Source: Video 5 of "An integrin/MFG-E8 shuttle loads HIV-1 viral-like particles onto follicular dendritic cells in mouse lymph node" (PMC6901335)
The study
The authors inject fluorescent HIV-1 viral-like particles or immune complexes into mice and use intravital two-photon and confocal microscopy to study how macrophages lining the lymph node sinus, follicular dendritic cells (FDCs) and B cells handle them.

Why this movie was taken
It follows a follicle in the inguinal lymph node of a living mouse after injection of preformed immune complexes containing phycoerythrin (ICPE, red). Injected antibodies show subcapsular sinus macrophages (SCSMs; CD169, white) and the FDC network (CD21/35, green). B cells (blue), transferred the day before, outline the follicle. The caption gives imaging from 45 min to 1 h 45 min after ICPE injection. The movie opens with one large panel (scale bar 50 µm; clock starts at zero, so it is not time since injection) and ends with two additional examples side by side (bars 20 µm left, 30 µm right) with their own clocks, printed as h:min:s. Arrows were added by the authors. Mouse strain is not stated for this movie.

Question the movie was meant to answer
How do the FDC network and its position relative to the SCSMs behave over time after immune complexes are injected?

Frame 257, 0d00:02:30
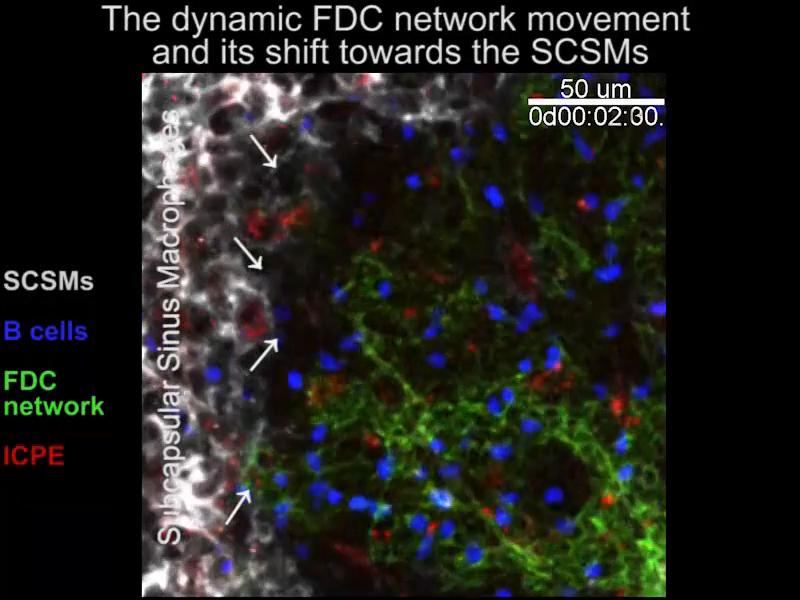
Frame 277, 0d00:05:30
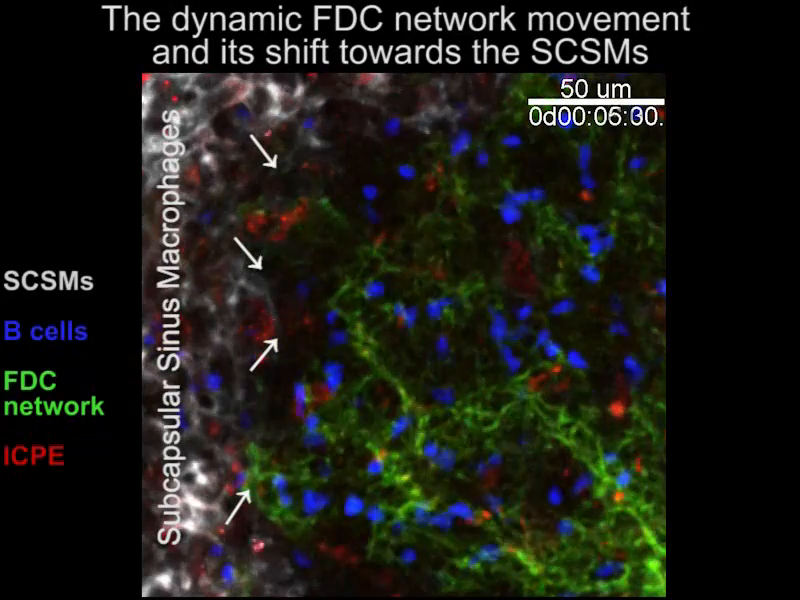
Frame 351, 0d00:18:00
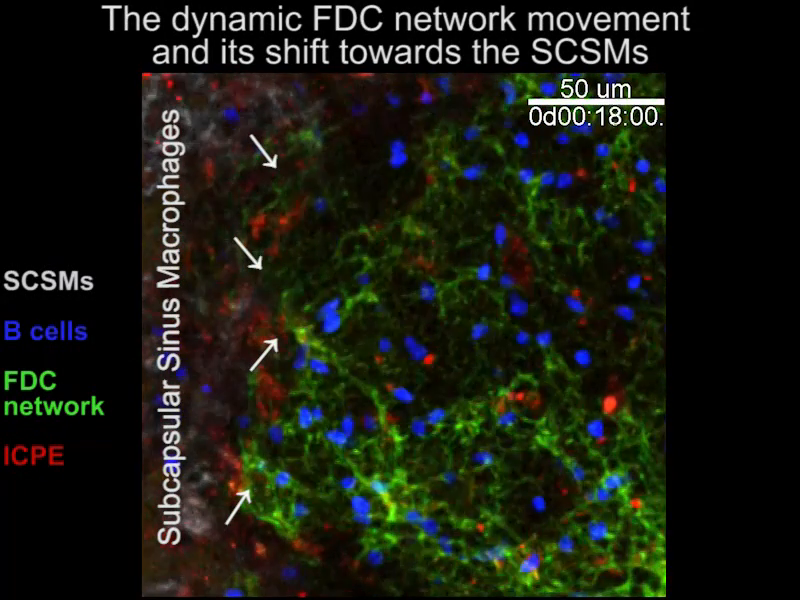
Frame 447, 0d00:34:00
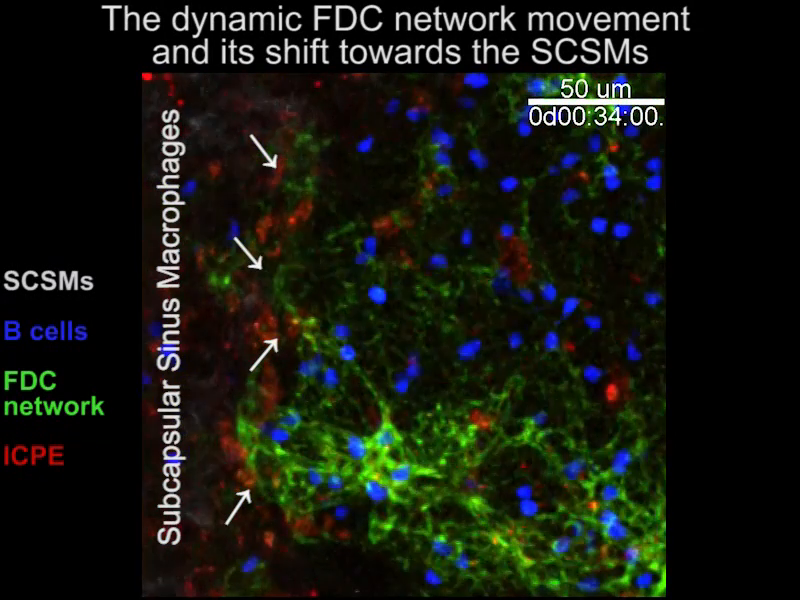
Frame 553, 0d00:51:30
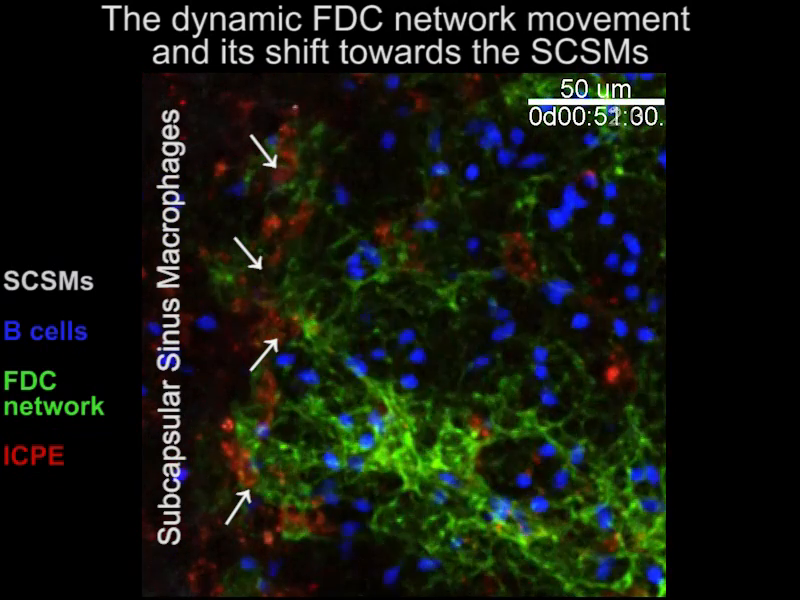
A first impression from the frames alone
The gap appears to close from both sides: ICPE granules spread inward from the macrophage layer as the FDC tip comes to meet them. Seen: at 5:30 the ICPE patch lies mostly rimward of the arrow tip, inside a CD169-outlined polygon. By about 7:30 it is granular and extends past the arrow into the FDC-poor gap. The FDC strand tip reaches this zone by about 12 min. FDC/ICPE overlap then sits at the tip around 15-20 min and recurs as spots to about 48 min. My notes described only the FDC side of this approach. Inference: an ICPE-loaded macrophage process or the cell itself, or small carrier cells, may reach into the follicle and make a lasting handover site with an FDC. CD169 fades over the same minutes, so a plane cutting slightly deeper through a sloping macrophage could produce the same spread.

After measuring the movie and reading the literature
Antigen near follicle edge appears, doesn't advance inward
The red immune-complex signal does end up beside the follicular dendritic cell strand, but at this one site its inner part appears as a separate island rather than spreading inward, while the imaged slice probably shifts deeper, so a macrophage reaching in is not shown.

First, the limits: this is one event at one site, and the test that would settle it, the raw z-stack, is not available.

The first reader proposed that the gap between subcapsular macrophages and a follicular dendritic (FDC) strand closes from both sides, immune complexes (ICPE) spreading inward as the FDC tip comes outward.

The FDC half is visible. The edge moves from x 354 at 4 min to 310 at 12 min, then about 286 at 20 min (0.37 µm/px). Overlap with ICPE is absent before 12 min, present at 13-18 min and again at 33-49 min. It is weak: under strict unmixing only the later overlap exceeds the network elsewhere.

The ICPE half fails as described. ICPE lies beyond the arrow by 7-8 min, but a separate island is already there at x~311 by 4 min, with a dark gap to the rim patch. Its inner edge stays at 309-320 until 12 min and its centroid drifts rimward. The kymograph shows standing stripes. None of 2 other movies or 2 extra clips shows inward spread.

Other changes accompany this. Rim CD169 falls from 117 to 43 in under 7 min, and the FDC network moves outward on 3 of 3 edges measured. Of 6 large ICPE patches in the strip, 2 move clearly rimward, one along the FDC edge's time course. In Video 7 depth alone shifts the FDC edge about 32 µm. I infer, at about 60%, that the slab moved deeper along a sloping rim and revealed ICPE already beneath the macrophages.

Several measurements go against that. The outer ICPE patch keeps its pattern and bottom-rim CD169 texture holds, so bleaching contributes; left-rim CD169 creeps inward. Two of the 6 patches stay put and one seems to go inward, possibly by merging. The two panels show no depth offset, and in one extra clip the FDC network condenses with little CD169 loss. A real FDC shift toward stationary ICPE, the authors' view, is therefore kept at 28%; neither leading account needs inward ICPE motion.

The paper already tracks the FDC at what appears to be this site (Fig 6B ROI 3) and shows an ICPE-containing abutment at 3 h (Fig 6C). Resting sections show CD169+ material inside follicles (Fig 6 supplement 2), and macrophage tails are described as relatively static.

Verdict: apposition in projection is seen and largely published; two-sided closing is most likely an optical-section effect. Handover and macrophage reach remain untested.

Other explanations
A. Real FDC shift toward ICPE that is essentially stationary, the authors' reading (about 28%). For: FDC edge moves smoothly and stops at the ICPE; Fig 6B ROI 3 about 27 µm; FDC change without much CD169 loss in 1 of 2 extra clips. Against: co-moving ICPE cell, outward movement on 3 of 3 edges, CD169 loss; in Video 7 before toxin the shallowest-slab FDC area falls 4,009 to 976 px over 40 min, with no rimward shift, though that is later after injection and may itself drift. Predicts no inward ICPE motion.

B. Macrophage process or cell extending inward (about 6%). For: no ICPE at 2-3 min, present from 4 min; CD169 creep inward; outer patch shift before 4 min. Against: island first, inner edge fixed, centroid then rimward; opened paper states SCSM tails are relatively static in real-time studies.

C. Small carrier cells (about 4%). For: separate granules. Against: granules stay near x 290-315 for minutes; no carrier was tracked.

D. Noise, compression or display step (about 2%). Against: signal lasts tens of minutes; panel medians change smoothly. A gradual gain change cannot be excluded because several ICPE patches brighten together.

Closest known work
Nearest: PMC6901335 (source, opened): same field, FDC approach and contact plotted. What is left as new: only the claim that ICPE advances inward, which the pixels do not support.
PMC3365896 (opened): SCSM tails reach into the follicle, described as relatively static; antigen displayed on tails. Same anatomy, which can place ICPE in the gap without movement; no FDC approach.
PMC7614509 (opened): CD169-lineage macrophages prepositioned in follicles, non-migratory with mobile processes; movies drift-corrected. A possible identity of the inner ICPE cells (inference); not about handover to FDCs.
PMC4358226 (opened): SCSM capture and FDC deposition of tumour antigen; no two-sided closure in passages read.
PMC6413714 (opened): background only.
PMC4574315 (not opened): gp120 capture by sinus macrophages.
Carrier B-cell relay (Phan 2007, 2009): seen only as citations, not read.

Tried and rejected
Time-lag matching of enlarged to large panel for depth: best at lag 0 or ±1 min, 4 of 4 times; no depth offset. Display step: medians smooth. Overlap as proof of handover: depends on unmixing. Rigid xy drift as sole cause: upper patch and interior spot move 10 px or less in x to 20 min while FDC edge moves 84 px. Automatic tracking of this site's patch: merged with rim ICPE, so the banded centroids and edges of a check were used.

